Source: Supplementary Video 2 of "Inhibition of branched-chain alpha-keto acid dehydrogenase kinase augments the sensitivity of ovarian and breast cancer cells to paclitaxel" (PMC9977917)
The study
The authors test whether blocking BCKDK, a mitochondrial kinase that controls the breakdown of branched-chain amino acids, changes how cultured ovarian and breast cancer cells respond to paclitaxel, a drug that acts on microtubules.

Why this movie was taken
It is one of a set of examples used to follow the shape and division of single cells under drug treatment. It shows MCF-7 human breast cancer cells given paclitaxel (9.5 nM) plus the BCKDK inhibitor DCBC (100 µM). According to the methods, the inhibitor was given for 48 h before paclitaxel was added and imaging began. Single panel, greyscale, with no fluorescent marker described; the type of transmitted-light contrast is not stated. Images were taken every 17 min for about 24 h; one second of video is 8.5 min of real time, so each image is repeated over many video frames. No clock or scale bar is visible in the frames.

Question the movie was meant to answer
How do the shape, attachment and division of individual cells behave over the recording with both drugs present?

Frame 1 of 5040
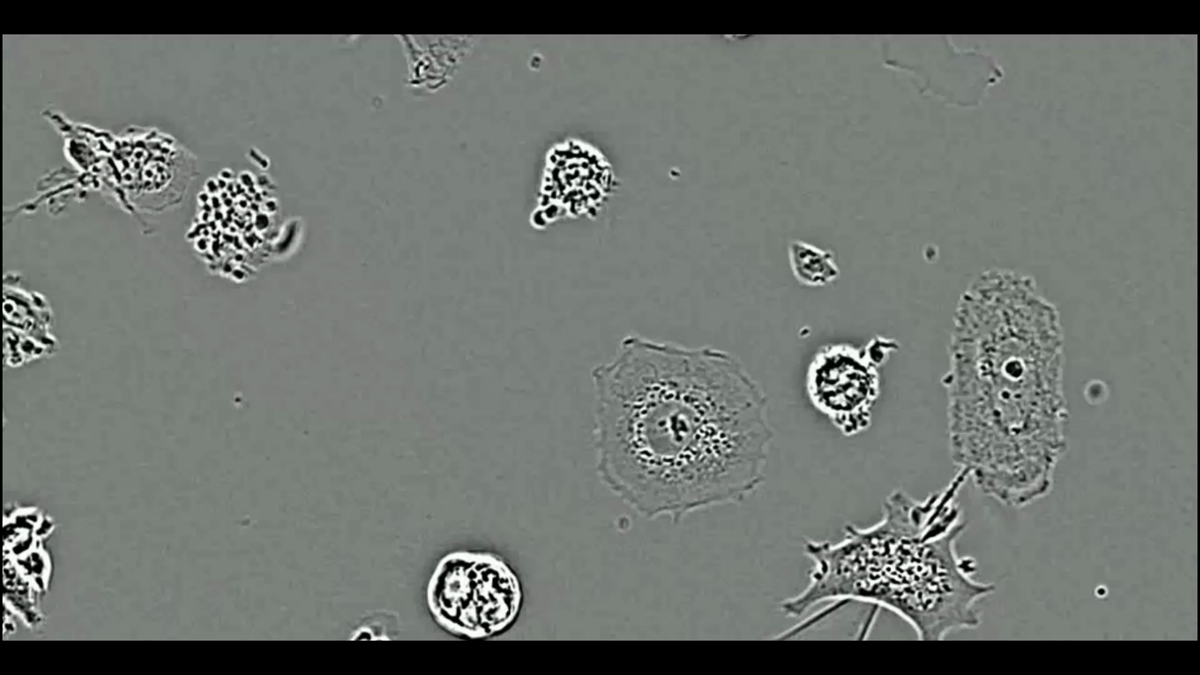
These are MCF-7 breast cancer cells, an epithelial line that normally grows in cohesive islands, here sparse enough to follow singly. Each cell holds itself flat through integrin adhesions and a contractile actin cortex, while microtubules organise its interior. To divide, it loosens its adhesions, rounds up and rebuilds its microtubules into a spindle. Paclitaxel stabilises microtubules; in other work, low nanomolar doses cause faulty or delayed mitoses. BCKDK normally phosphorylates and restrains the enzyme complex that commits branched-chain amino acids to breakdown, so 48 h of DCBC should already have released that brake. The movie asks how cells hold their shape, attach and divide under both drugs.

The population starts out mixed. The central cell is in interphase and well attached: its thin lamella is spread on all sides around an intact nucleus with dense nucleoli, ringed by granules that are probably vesicles or lipid droplets. An elongated neighbour is equally flat. The angular cell below them pulls against a few anchor points, giving concave edges and thin tethers. A smooth, refractile round cell could be mitotic or merely poorly attached. Several compact cells are knobbly and granular, probably blebbing or dying. Since paclitaxel has only just been added, this damage may predate it.

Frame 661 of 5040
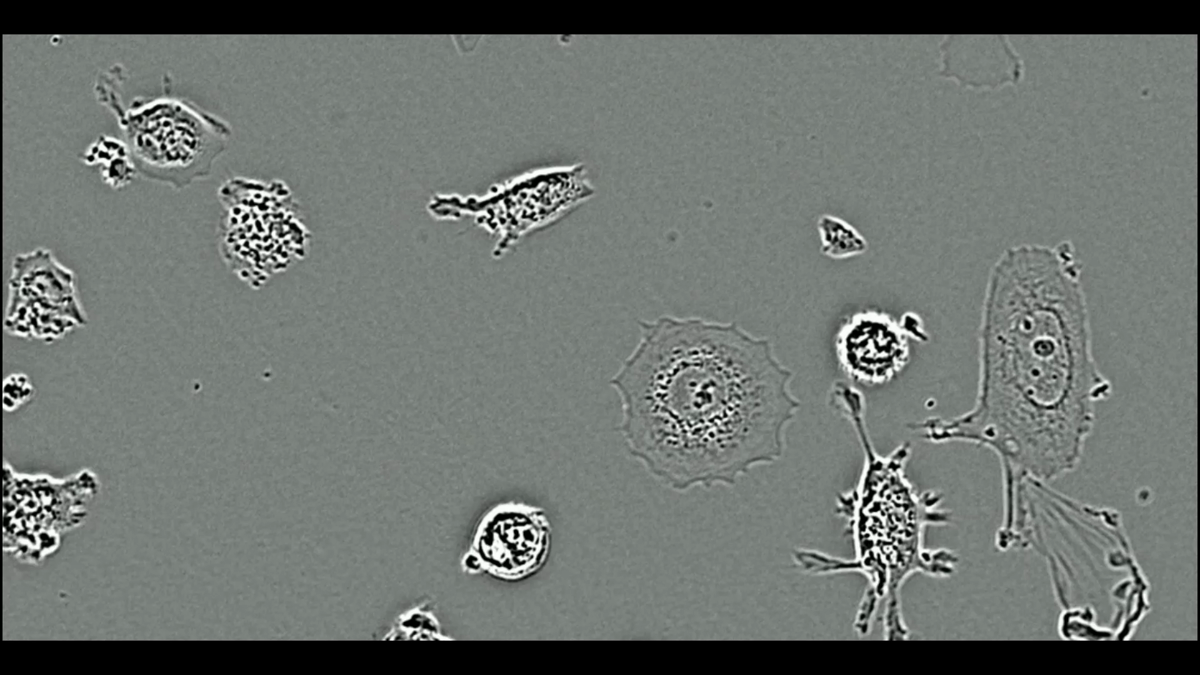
Over about three hours, the attached cells keep remodelling their adhesions and none divides. The angular cell changes most. It tears free of its lower anchors within roughly the first hour, leaving fragments on the substrate, then pulls in and sends out new arms with splayed tips. After touching the elongated cell, it separates and narrows into a spindle-shaped body with thin arms. This suggests strong actomyosin pull on a few adhesions, with actin still able to build protrusions. Around that contact, a fan-shaped lamella appears and stays joined to the elongated cell, which probably made it.

The central cell stays spread, its edge now scalloped, as if contractile arcs span fixed adhesions.

The upper-left cell appears multinucleate: several rounded nuclear compartments, each with one or two dense nucleoli, lie side by side within its raised body. They are there within the first 20 minutes, so they probably come from a division that failed before paclitaxel could have acted.

The earlier suggestion that the compact, knobbly cells were dying was too broad: the upper one has elongated into a polarised shape and a left-hand one has spread, so both are alive. The smooth round cell stays rounded and gains a small bleb. Mitotic delay or poor attachment could explain this; no chromosome plate is clear.

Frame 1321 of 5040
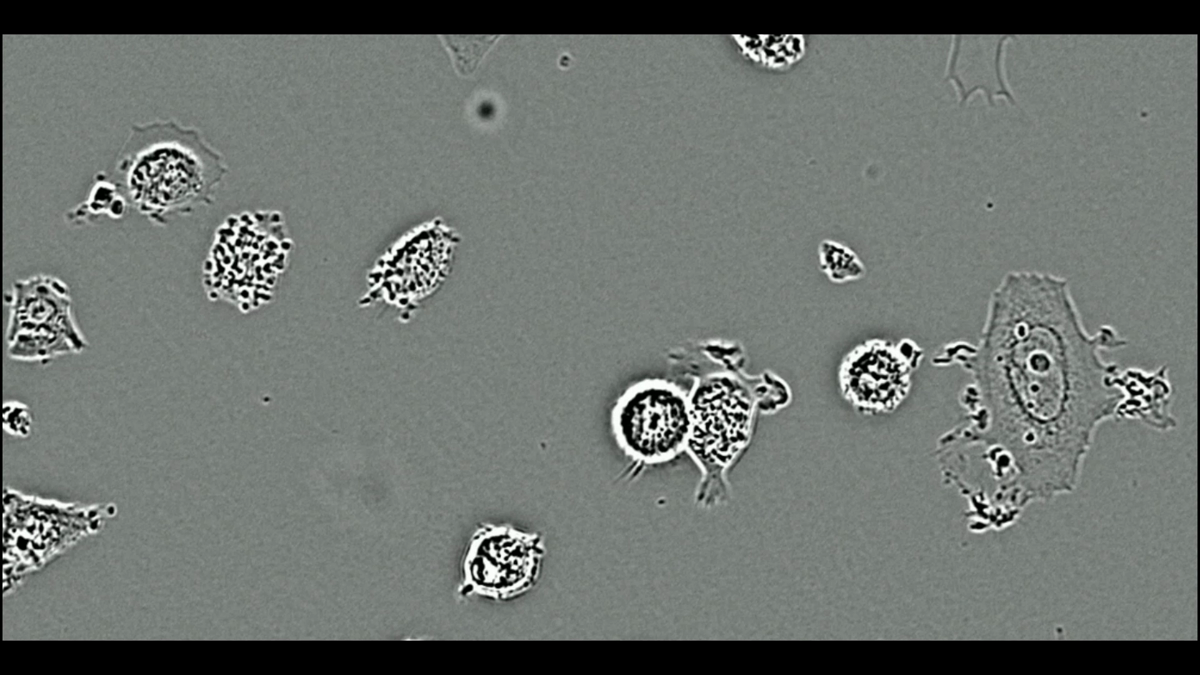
The central cell most likely enters mitosis about five hours into the recording. After staying flat, with a nucleolus still visible, it collapses its whole lamella within a single 17-minute sampling step and becomes a smooth, strongly refractile sphere, still moored by fine retraction fibres; no nucleolus can be made out afterwards. In other cells, mitotic kinases dismantle most focal adhesions (PMC9106588) while cortical actomyosin and osmotic pressure round the cell, so paclitaxel and DCBC have not blocked this step here. About an hour later it is still undivided. Some delay would fit a spindle checkpoint held on by paclitaxel-stabilised microtubules, but an hour alone is not abnormal, and no chromosome plate is clear.

The angular cell leaves its elongated neighbour, briefly touches the blebbed round cell, then crawls up against the mitotic one, so it still polarises and migrates. The elongated cell pulls in its fan and ruffles at its ends. The lower round cell grows corners and a thin rim without dividing, apparently reattaching. This favours poor attachment over mitotic delay, though mitotic exit without division remains possible.

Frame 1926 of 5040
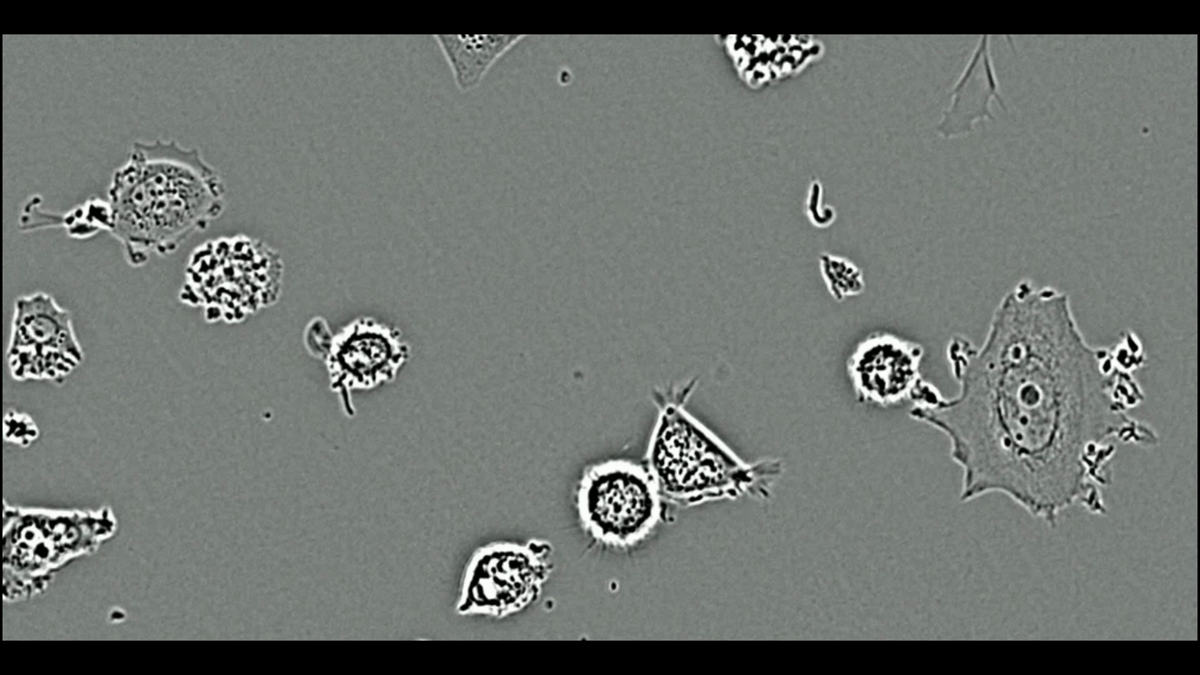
The central cell is now probably held in mitosis. It has stayed a smooth, refractile sphere through this interval, roughly four hours after rounding, with no furrow or daughters. Mitosis in untreated epithelial lines usually takes about an hour, and in a companion recording with both drugs MCF-7 cells round, show a chromosome plate and split within about an hour, so this strengthens the case for delay. The likely cause is paclitaxel: overly stable microtubules attach poorly to kinetochores, keeping the spindle checkpoint on. No such plate is clear here, which fits chromosomes that are not aligned but could also be a plate seen face-on; DCBC's contribution cannot be separated. The even outline argues against death so far.

The angular neighbour stays beside it, briefly rounding, respreading with ruffles all around, then tightening into a triangle with taut edges and splayed tips. Its actin machinery clearly still works. The weakly anchored mitotic cell shifts by less than its own diameter, perhaps dragged or pushed by this neighbour.

The elongated cell keeps an intact interphase nucleus and extends a process to the blebbed round cell. The compact granular cell contracts from an oval and, about eight hours in, puts out its first thick rod, which loops back on itself. The lower cell becomes pointed and stays undivided, and the upper-left cell spreads flatter, so attachment is not failing everywhere.

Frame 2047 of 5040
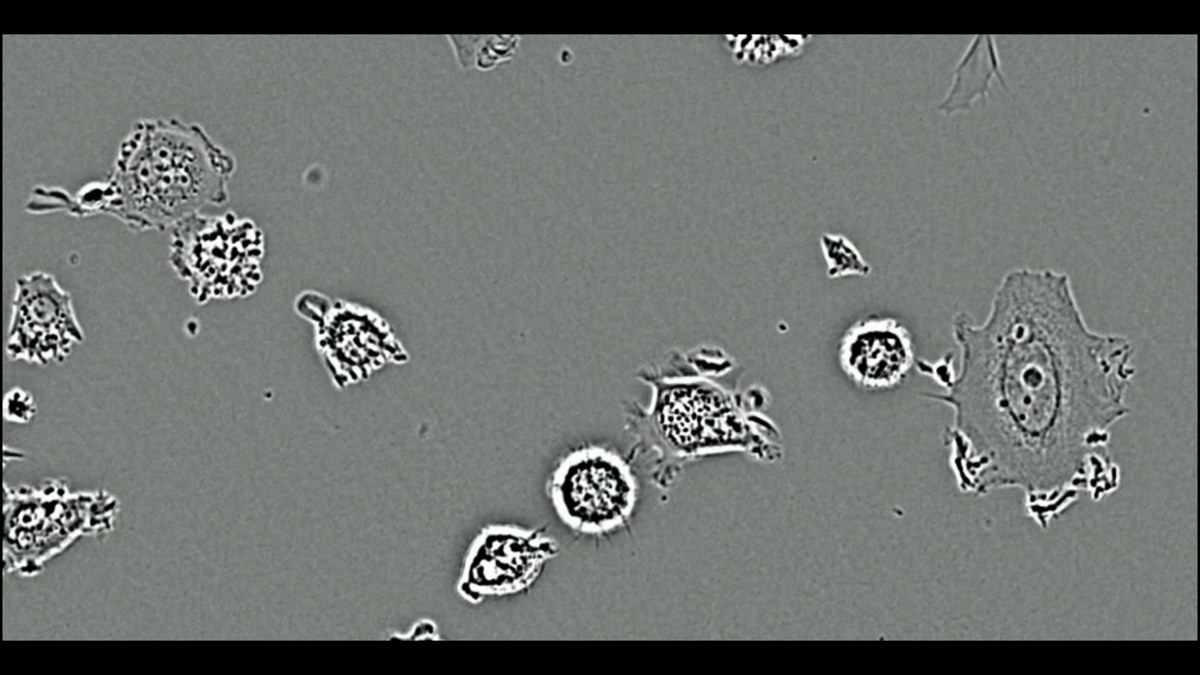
The mitotic cell remains held, now roughly four and a half hours after rounding, while its angular neighbour lets go of it. Over this half hour the neighbour first loses its triangular shape, contracting into a pear-shaped body with only a thin strand reaching toward the round cell. It then respreads, sending ruffles out on several sides and a thin lamella back toward the mitotic cell. Its adhesions probably gave way under actomyosin tension, and Rac-driven actin assembly, a guess here, then rebuilt the edge. The mitotic cell shifts away by about a third of its diameter, keeping its smooth outline and fine retraction fibres, so it is weakly anchored but not blebbing or dividing.

The elongated cell strips the blebbed round cell of its small satellite body. That body, carried at the round cell's edge until now, is drawn out on a strand where the elongated cell's process touches it, then sits beside the elongated cell's edge, leaving the round cell smoother and still undivided. The process probably stuck to it and pulled it off as it retracted. Ruffling on the elongated cell moves from its flank to its lower end. Interphase cells are thus remodelling within single 17-minute steps, in contrast to the stalled mitosis.

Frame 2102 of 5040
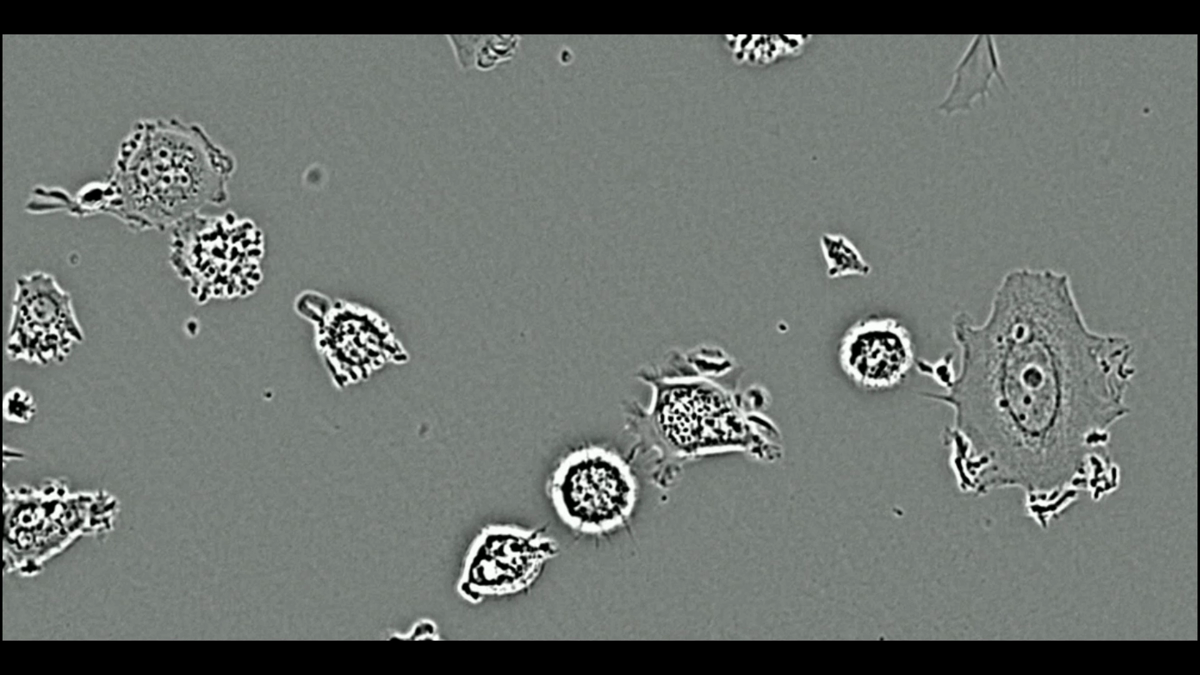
No cell visibly changes here, and this is probably the same exposure held on screen rather than a real pause. The gap is shorter than the 17-minute sampling step, and even the ruffles on the angular cell and the fine retraction fibres of the mitotic cell are the same in every detail. Living lamellae would normally have shifted in that time, as these did over the previous steps.

The interval therefore cannot show that migration has stopped, and it adds no time to the suspected mitotic arrest. At this time point the mitotic cell is still smooth and undivided, the angular neighbour is respread beside it, and the elongated cell keeps its flat lamella and interphase nucleus. The knobbly cell touching the spread upper-left cell is equally unchanged, so whether it is blebbing actively or dying remains open.

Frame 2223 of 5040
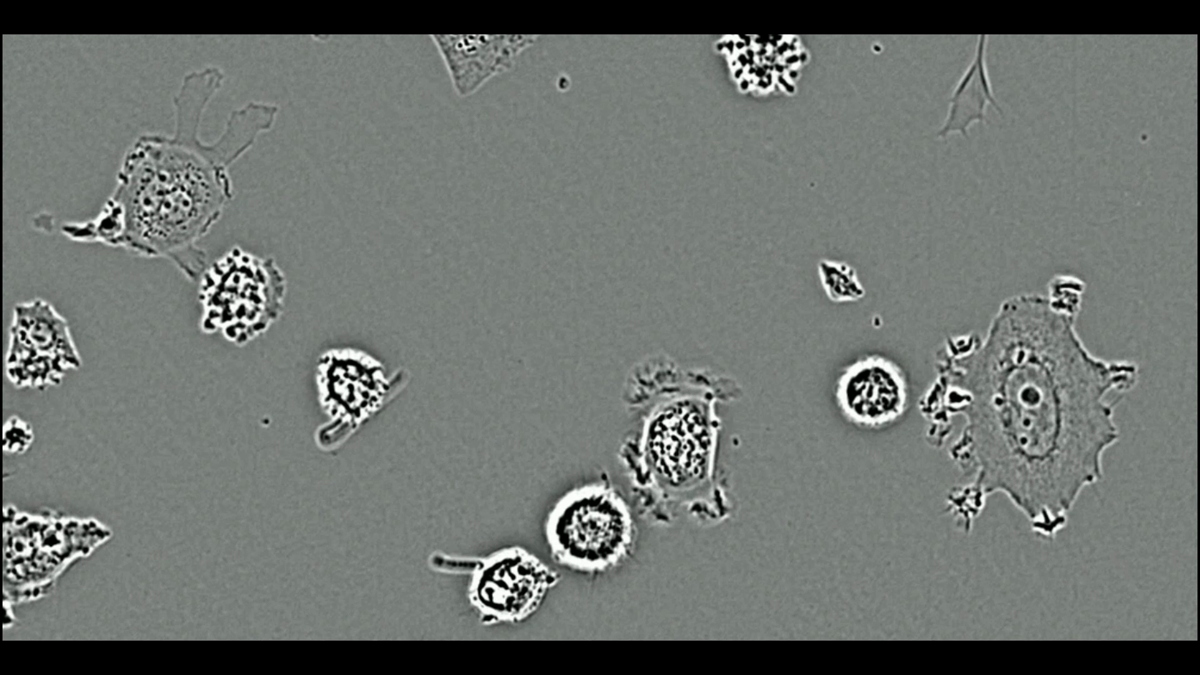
The mitotic cell is still held, now more than five hours after rounding, as the interphase cells around it rebuild their edges over three sampling steps. It remains a refractile sphere without furrow, daughters or a clear chromosome plate.

Its angular neighbour first draws its ruffles into a taut triangle, then withdraws the arm pointing toward the blebbed round cell and turns its long axis, fanning lamellae at both ends. It can switch polarity, but makes little headway.

The upper-left cell spreads a broad lamella that splits into two slender arms, probably as adhesions hold the tips while the membrane between them retracts. Its knobbly neighbour separates, then gains a thin rim, which favours blebbing over death.

The lower cell loses its points and rounds, keeping one straight, blunt rod; the compact granular cell also rounds and makes rods that change direction. These could be cylindrical blebs or, as in other paclitaxel-treated breast cancer cells, extensions stiffened by stabilised microtubules.

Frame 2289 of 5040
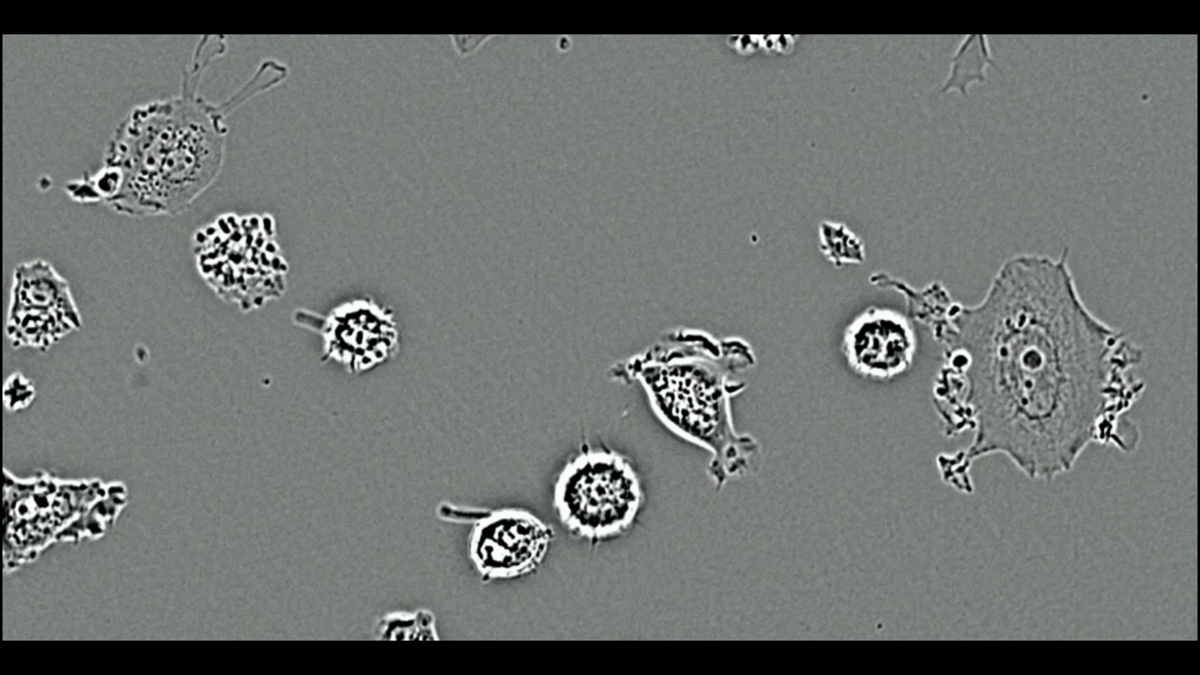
The angular cell repolarises away from the mitotic cell. In a single sampling step it withdraws the lamella facing that cell, replaces it with a taut, concave edge and concentrates its ruffles on the opposite side. Rear contraction with actin assembly at the new front would probably do this. The real gain in distance is small, because debris and cells share most of the displacement, so the stage moved.

The mitotic cell remains smooth, undivided and tethered by retraction fibres, extending the suspected arrest by one step.

The lower cell's rod persists with almost unchanged length. Ordinary blebs usually retract within minutes, so this favours a stiffened extension, possibly filled with microtubule bundles. The compact granular cell now shows just one short rod, so its rods are less stable.

The elongated cell extends a ruffled process over the blebbed round cell and ruffles along its far flank, its interphase nucleus intact. The upper-left cell rounds its outline as its two arms thin and its tail retracts. Its knobbly neighbour loses its thin rim, so that spreading was brief.

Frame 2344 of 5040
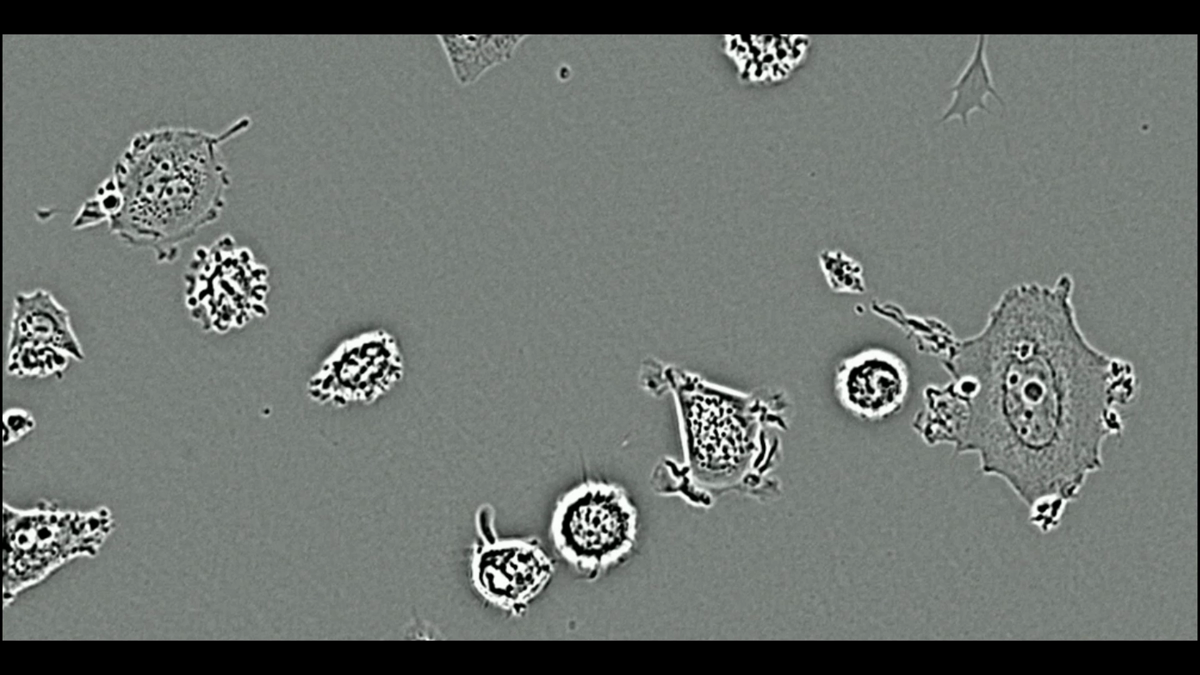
The angular cell keeps moving away from the mitotic cell, and its protrusive front swings round. The upper edge, full of ruffles one sampling step ago, is now taut and straight, while ruffling gathers on the far side and at the corners. Actin assembly has probably shifted there, with contractile bundles spanning the adhesions between. Once the shared stage shift is discounted, its body gains less than its own width.

The mitotic cell stays in place, tethered and undivided, close to six hours after rounding.

The lower cell's rod has swung from sideways to upright and now curves slightly, so it is not fixed to the substrate along its length. Its persistence still fits microtubule bundles, but the curve weakens the idea of a rigid strut. The compact granular cell loses its rod and elongates into an oval.

The upper-left cell withdraws one arm and shortens the other. The elongated cell pulls in some flank ruffles and builds a new cluster at its lower tip, its interphase nucleus intact.

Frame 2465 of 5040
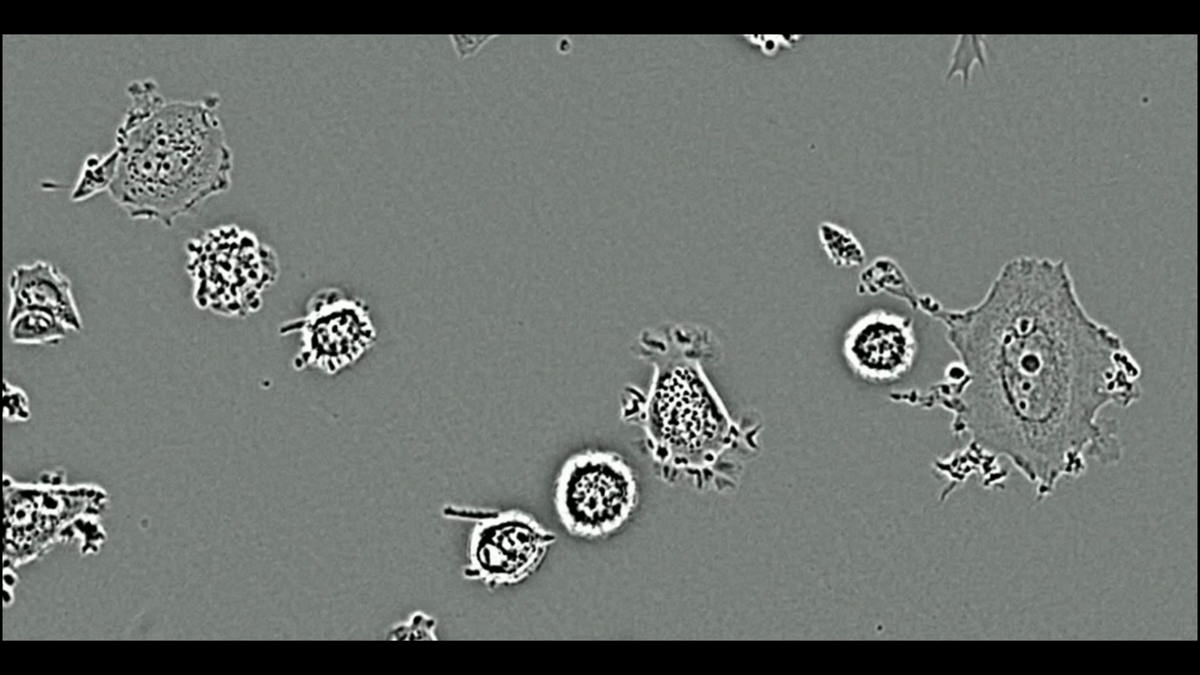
The angular cell reverses the retreat I described, so that was a brief excursion rather than sustained migration. It first contracts into a taut quadrilateral with thin arms and reaches its ruffles back toward the mitotic cell. It then fans a broad lamella from its upper end while ruffling along its opposite side. With the stage shift discounted, its body returns by roughly half its width. Actin assembly and contraction are clearly active, but opposing fronts probably compete, so it polarises without persisting.

The mitotic cell stays smooth and undivided, now more than six hours after rounding.

The lower cell's rod swings back sideways and is straight again with its length kept, and a second, short one appears. This fits a stiff extension pivoting at its base, perhaps microtubule-filled. The compact granular cell rounds and regrows short rods.

The elongated cell's upper process touches the small granular body, then draws back into a swollen tip. The upper-left cell loses its last arm and ruffles at its top instead.

